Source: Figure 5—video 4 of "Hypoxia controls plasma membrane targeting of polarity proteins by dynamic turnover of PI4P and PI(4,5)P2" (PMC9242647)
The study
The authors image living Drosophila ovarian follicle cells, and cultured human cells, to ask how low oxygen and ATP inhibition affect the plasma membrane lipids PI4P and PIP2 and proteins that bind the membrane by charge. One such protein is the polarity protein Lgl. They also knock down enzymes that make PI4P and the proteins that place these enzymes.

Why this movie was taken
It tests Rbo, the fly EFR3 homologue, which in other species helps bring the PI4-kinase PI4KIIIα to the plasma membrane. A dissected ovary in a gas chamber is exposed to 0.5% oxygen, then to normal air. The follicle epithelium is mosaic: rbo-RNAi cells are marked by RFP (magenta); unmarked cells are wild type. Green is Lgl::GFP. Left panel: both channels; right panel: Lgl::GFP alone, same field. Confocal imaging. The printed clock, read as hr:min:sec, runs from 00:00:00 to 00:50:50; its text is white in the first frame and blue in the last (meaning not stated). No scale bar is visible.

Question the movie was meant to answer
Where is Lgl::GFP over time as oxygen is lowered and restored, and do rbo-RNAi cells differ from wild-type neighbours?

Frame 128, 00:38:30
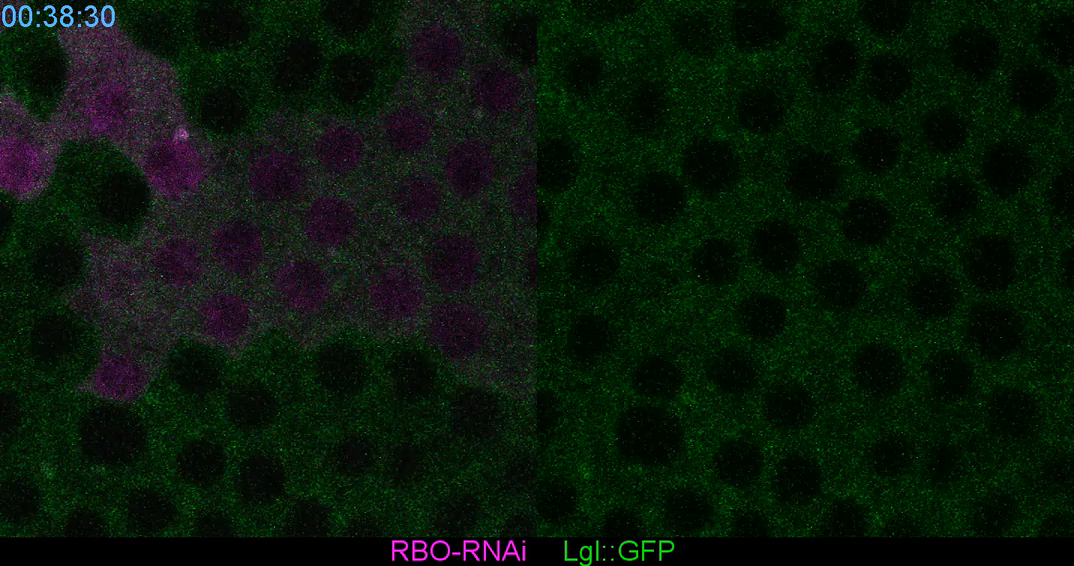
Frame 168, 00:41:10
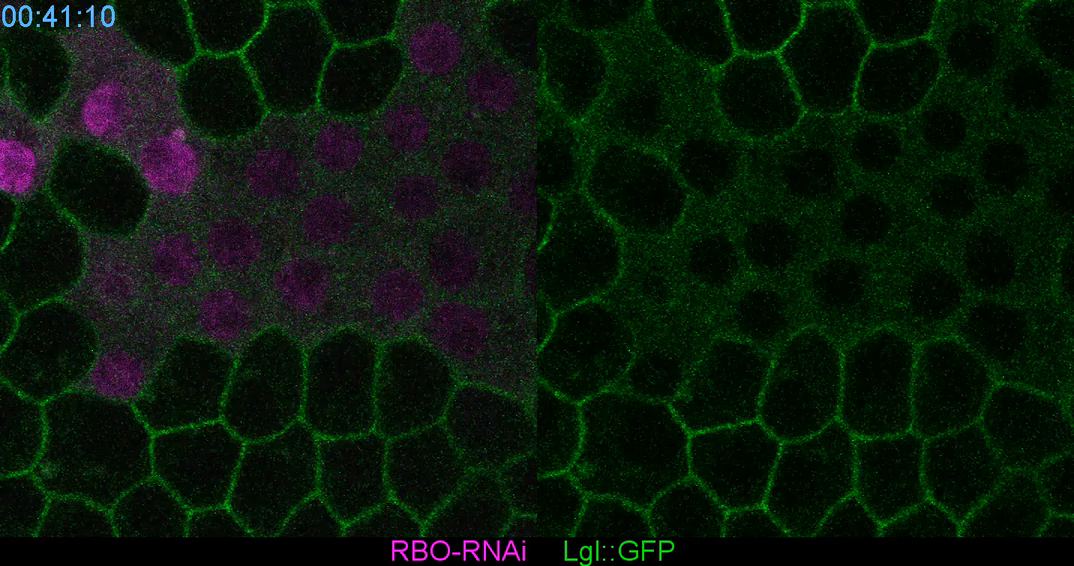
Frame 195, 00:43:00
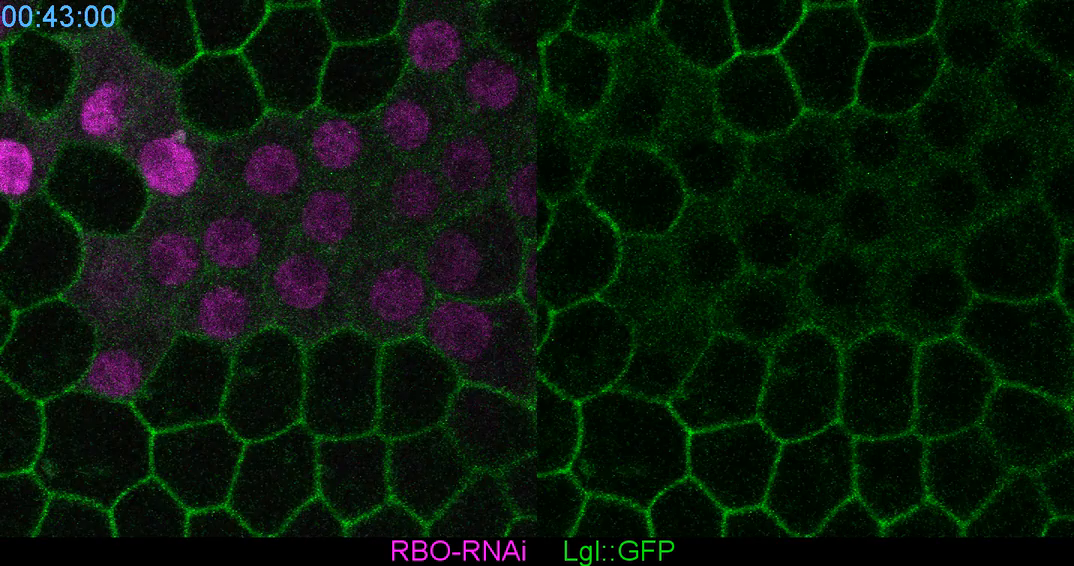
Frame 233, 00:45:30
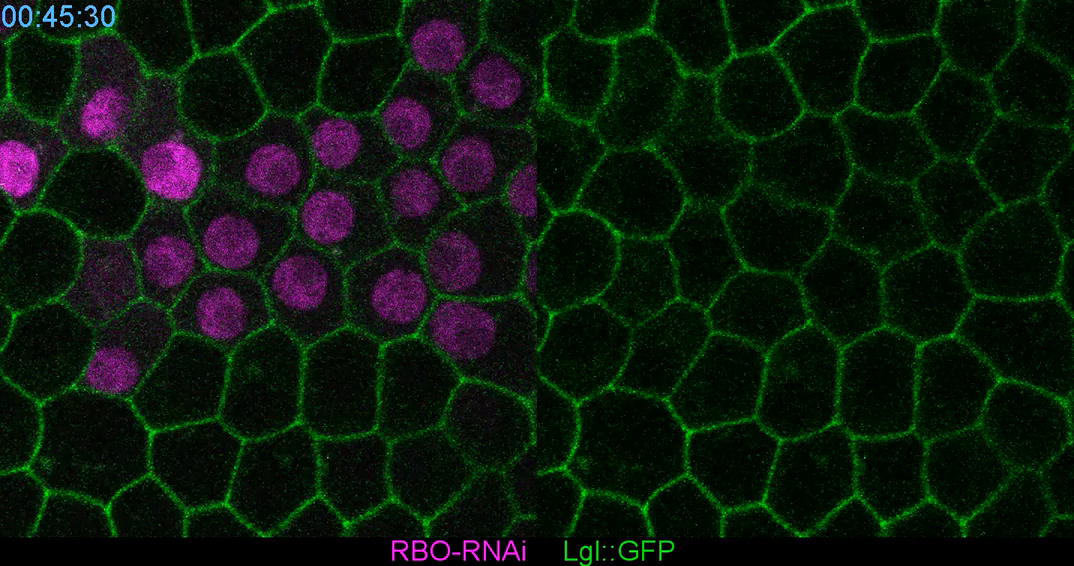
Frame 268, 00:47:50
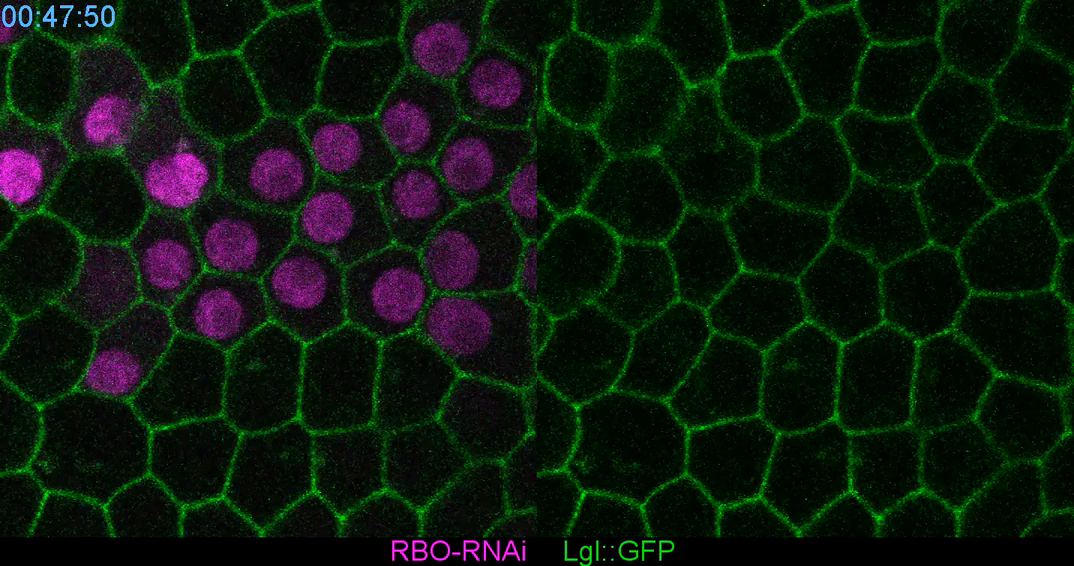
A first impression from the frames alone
Two groups of rbo-RNAi cells recover nuclear RFP and membrane Lgl in opposite order. Seen: the strongly marked cells are the first to re-concentrate RFP in nuclei (from about 40:00, clear by 40:40-41:10), yet they are among the last to clear cytoplasmic Lgl. The two dimmer cells at the lower margin re-form a shared Lgl border first (about 42:00-43:00), while their nuclei are still among the dimmest. Known: nuclear import depends on the Ran system and energy; Lgl membrane binding depends on PI4P/PIP2. Inference: in one clone under the same gas, a single ATP threshold cannot easily set both recoveries. Lgl return may follow knockdown strength, with RFP as a rough guide, while nuclear import follows local energy. Cells may also divide returning ATP differently between lipid synthesis and transport. Most other marked cells regain nuclear RFP about two minutes before Lgl. Different section depth in these cells is the main alternative.

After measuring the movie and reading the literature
Nuclear and membrane recovery out of step
When air returned to oxygen-starved fly egg-chamber cells lacking Rbo, a red marker regained the nucleus before the protein Lgl left the cytoplasm in 18 of 20 cells, two dim neighbouring cells did the reverse, and the timing of one recovery did not predict the other.

What could not be tested comes first: this movie has no ATP sensor, no measure of Rbo, no z-stack and no RFP-only clone. The cause is therefore inferred.

Low oxygen drives Lgl off the membrane and lets the red marker leave nuclei; air reverses both. The first reader saw two groups of rbo-RNAi cells reverse them in opposite order. I removed held frames, tracked 20 marked cells and timed each recovery as a fraction of its own range. By cytoplasmic Lgl, 18 of 20 cells recover the nucleus first, typically by 1.2 minutes. The 2 of 20 that do not are the dim pair named by the reader, and their shared border is the first of 40 RNAi-RNAi borders to return. The strong cells are early for the nucleus; two of three are late for Lgl and one is early.

The reversal is narrower than it first looks. Measured on membrane Lgl averaged over each cell's RNAi borders, 0 of 20 cells are reversed; only 2 of 38 borders return before both of their nuclei. The dim nuclei look last mainly because they hold least RFP. Nor is there an inverse rule: the two timings are uncorrelated, and weakly positive without the five named cells.

Nuclear return depends on position rather than RFP level, suggesting local oxygen, although the wild-type spatial trend is not significant. Strong cells lose border Lgl earliest, as stronger knockdown would predict, but Lgl loss predicts nuclear return and not Lgl return, which fits position better. The paper's Rbo::GFP control shows no visible residue in marked cells, dim ones included. Both results lower my confidence in knockdown strength as the cause.

In four other movies the nucleus again leads in most cells (14/15, 10/11, 29/33, 17/23) and timings are uncorrelated after spatial correction, but bright cells are not consistently late. Those segmentations were automatic. The specific Lgl pattern in rbo-RNAi was seen in one movie only.

The paper already reports uneven Lgl recovery in PI4K-3KD and wortmannin delaying PI4P without delaying ATP, so failure of a single ATP threshold is expected. Figure 5A shows the red marker's movement without comment in the passages found, and Figure 5A' plots means. What remains new is a per-cell comparison of two recoveries, with two partly reversed cells: real, modest, and open to focus or placement.

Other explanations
Oxygen timing alone sets both: about 15%. For: recovery waves are visible in other movies; tN follows position; early loss and early nuclear return go together. Against: the dim pair are first for Lgl but mid-to-late for RFP; tN and tG do not correlate.
Section depth or focus: about 30% as main cause for the strong cells, 15% for the dim pair. For: borders of 12 and 17 look broad, cell 12's nuclear RFP ends far above its start (about 133 versus 90), so its plane moved; cell 18 is edge-clipped; the dim pair's lead is clear in cytoplasm but small at the membrane. Against: 26/34 have sharp borders by eye, and tG precedes tN at 20, 50 and 80% in both, though by only 0.04 min at 20% in cell 34.
Display of bright markers: partial; explains why dim nuclei look last, but normalised half-times keep the strong cells early.
Active division of ATP between import and lipid making: about 5-10%; no ATP sensor here.
Cell size: 26 and 34 are large, but area does not predict tG (rho -0.10, p 0.69). Clone edge: edge cells 32, 39, 30 are not early by tG.

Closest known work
PMC9242647 (source; opened in passages) is nearest: same movie, delayed mean Lgl return in rbo-RNAi, uneven Lgl recovery in PI4K-3KD, and ATP/PI4P uncoupling by wortmannin. Left as new: per-cell nuclear RFP versus Lgl timing, its lack of correlation, and 2 of 20 reversed cells. PMC12945098 (opened in passages): ATP depletion does not change nuclear-pore size in U2OS cells; shares energy loss and pores, not import recovery. PMC6351833 (not opened; abstract in search): Ran and nuclear import. That energy loss stops Ran-dependent import is established knowledge; my searches did not return a primary paper for it.

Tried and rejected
Nucleus-only pipeline found too few cells and crashed; replaced by membrane-based segmentation. Its 3KD tN-tG of +0.82 (n 11) became +0.24 (n 15) in the replacement, so that movie's correlation is method-dependent. WT border half-times above 43 min fail through Lgl overshoot, so WT timing was redone in the cytoplasm. Cells 27 (nucleus out of focus) and 28 (edge) excluded; cytoplasmic Lgl loss times of 5 and 18 are unreliable. An inverse rule, an RFP dose effect on Lgl return, and cell area were tested and not found. Reversal by mean membrane Lgl was tested and found in 0 of 20.

